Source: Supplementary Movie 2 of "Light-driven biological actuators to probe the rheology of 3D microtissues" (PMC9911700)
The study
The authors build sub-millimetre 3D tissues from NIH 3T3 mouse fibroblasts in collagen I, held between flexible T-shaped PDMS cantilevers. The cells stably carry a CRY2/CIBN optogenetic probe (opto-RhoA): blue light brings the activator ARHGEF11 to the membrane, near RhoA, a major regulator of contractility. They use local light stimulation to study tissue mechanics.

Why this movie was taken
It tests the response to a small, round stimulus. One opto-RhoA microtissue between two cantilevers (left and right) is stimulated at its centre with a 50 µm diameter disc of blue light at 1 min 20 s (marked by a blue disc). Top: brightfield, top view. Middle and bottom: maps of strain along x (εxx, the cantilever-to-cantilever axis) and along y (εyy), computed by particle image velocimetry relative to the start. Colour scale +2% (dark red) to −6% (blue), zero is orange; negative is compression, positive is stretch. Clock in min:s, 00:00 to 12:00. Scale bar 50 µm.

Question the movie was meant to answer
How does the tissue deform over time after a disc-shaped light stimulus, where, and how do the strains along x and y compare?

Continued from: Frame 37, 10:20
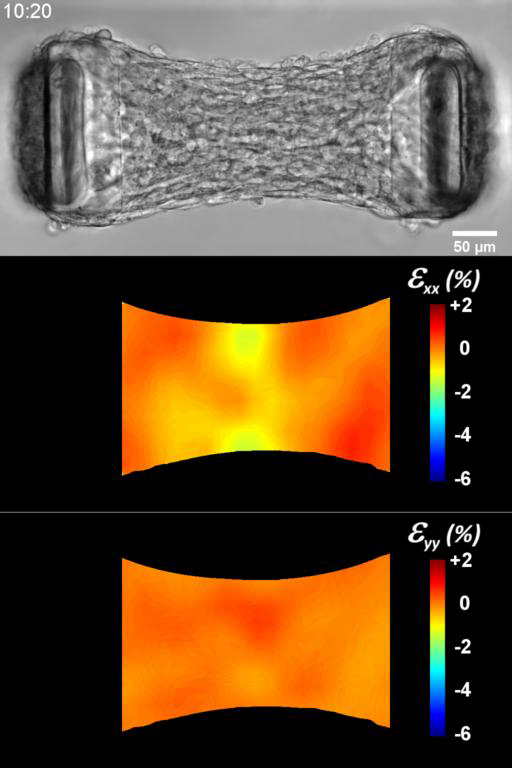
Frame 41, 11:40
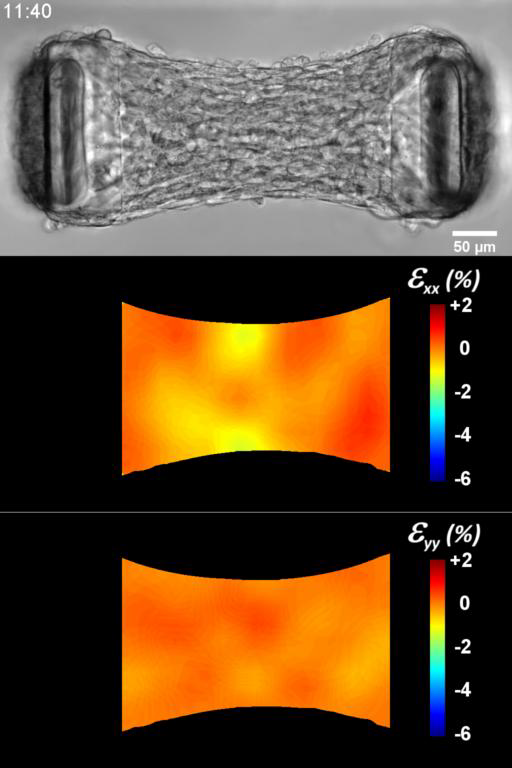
The tissue is still creeping back toward its resting shape more than 10 min after the light. x-compression at both free edges eases from 1.2–1.3% to about 1.1%, a continuation of their very slow decline. The core patch near zero has widened, leaving most of the lit centre within about 0.5% of its starting length. Slow viscous recoil of aligned edge cells and collagen could explain the lag, though a gradual drop in border-cell tension would look the same. The cantilevers are back to within about 0.2 µm of their starting separation, close to the tracking error, so the tissue's overall tension has essentially returned to its resting level.

Recovery is uneven rather than simply incomplete: the lower left flank stays compressed by up to 1%, still deepening, and the right flank stays stretched near its anchor. Neither fades with the centre, so unlit cells have probably shifted their own balance of pull, or the tracking has drifted. Along y, the off-centre stretch weakens slightly and strain stays within about half a percent.

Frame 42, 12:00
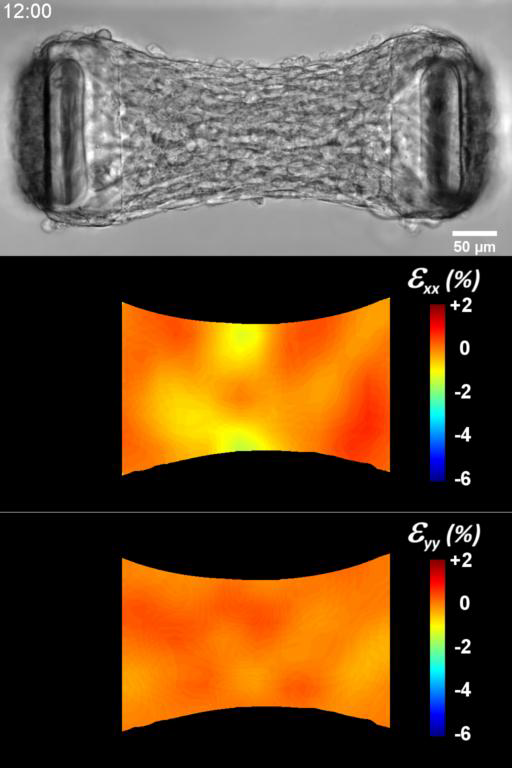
The tissue ends the movie close to its starting shape but not fully back, and it hardly changes over these last 20 s. The fibroblasts in the lit core stay within about half a percent of their original length along x, so nearly all the light-driven shortening there has reversed and the extra RhoA–myosin pull has probably gone. The cantilevers' nearly complete return supports this. The free edges keep roughly 1.0–1.2% compression, locally up to 1.5% at the lower one. Slow recoil, rearranged fibres and resting border tension all remain possible, the last because the edges had begun to compress slightly before the light.

The lower left flank stays faintly compressed and the right flank stretched near its anchor, while εyy stays within about half a percent.

Overall, a round signal produced a reversible, mainly lengthwise contraction of just over 4% along x, against about half a percent along y. That contrast fits force and stiffness directed by aligned cells and fibres, although the cantilever geometry could also contribute.

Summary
Fibroblasts in collagen hold the microtissue taut between two anchors, with cells and fibres aligned mostly along x. At 01:20, blue light should recruit ARHGEF11 to RhoA in the central cells, raising myosin-driven pull; the movie shows only the resulting deformation. By 01:40 the centre had shortened along x by about 1.6%. Compression deepened to 3.8% by 03:00, then held just above 4% from about 03:40 to 05:00. Unlit tissue beside the disc shortened too, and the flanks stretched by about 0.5% at most. The cantilevers bent toward each other by up to 1.9 µm (about 02:40) and took up most of the shortening; the flanks recovered only about a quarter along the midline. The cantilevers were already springing back by 04:40, while the centre stayed short. From about 05:00 local strain also relaxed, more slowly than it began, to 2.9% at 06:40 and 1.6% at 08:40, probably as CRY2–CIBN pairs separated and RhoA activity fell. By 12:00 the lit core was within half a percent of its starting length, but the free edges kept 1.0–1.2% compression (1.5% locally) and the flanks differed.

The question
The disc of light produced a transient, strongly directional deformation. x-compression peaked at the lit centre, formed a band reaching both free edges, and was accommodated mainly by cantilever bending and partly by stretch in both flanks (03:00 to 05:00). y-strain stayed within about 0.6%, with no lasting disc-centred compression: its early midline band of 0.3–0.5% faded at the centre by 04:40. The ratio was therefore roughly seven to one or more at the peak. Frames 01:40, 03:00, 06:40 and 12:00 show rise, near-peak, decline and near-recovery. The movie answers when, where and how x and y compare clearly for this tissue, but only partly for y, whose pattern is weak. It does not show why the response is directional. A companion recording favours alignment: a disc in the disordered centre of a four-post tissue shortened it similarly along x and y, although the anchors differ too.

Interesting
First, tension fell before strain: cantilever bending dropped by about a quarter from its maximum by 04:40 while the centre stayed at 4%, and at 08:40 it had recovered nearly 80% against about 60% for the strain. Viscoelastic creep under a fading pull is the likely cause. The order is fairly clear, though the movements are about 1 µm. Higher-magnification cantilever tracking with a RhoA or myosin reporter could test it.

Second, the lit core recovered before the unlit edges (09:20 to 12:00). Aligned border cells and fibres may recoil slowly, rearrange or hold more tension; the edges had begun to compress by about 0.2% before the light. I am moderately confident of the pattern, not the cause. The late compression of the lower left flank and stretch near the right anchor may also reflect unlit cells, or tracking drift. Unstimulated controls, repeats and myosin inhibition during recovery could test both.

Third, the centre shortened by 4% along x without clear widening along y. Active y pull may cancel passive widening, or the tissue may thicken or lose fluid. The missing widening is fairly clear; its explanation is a guess. Side-view or volumetric imaging, and tissues with other fibre orientations, could separate these.

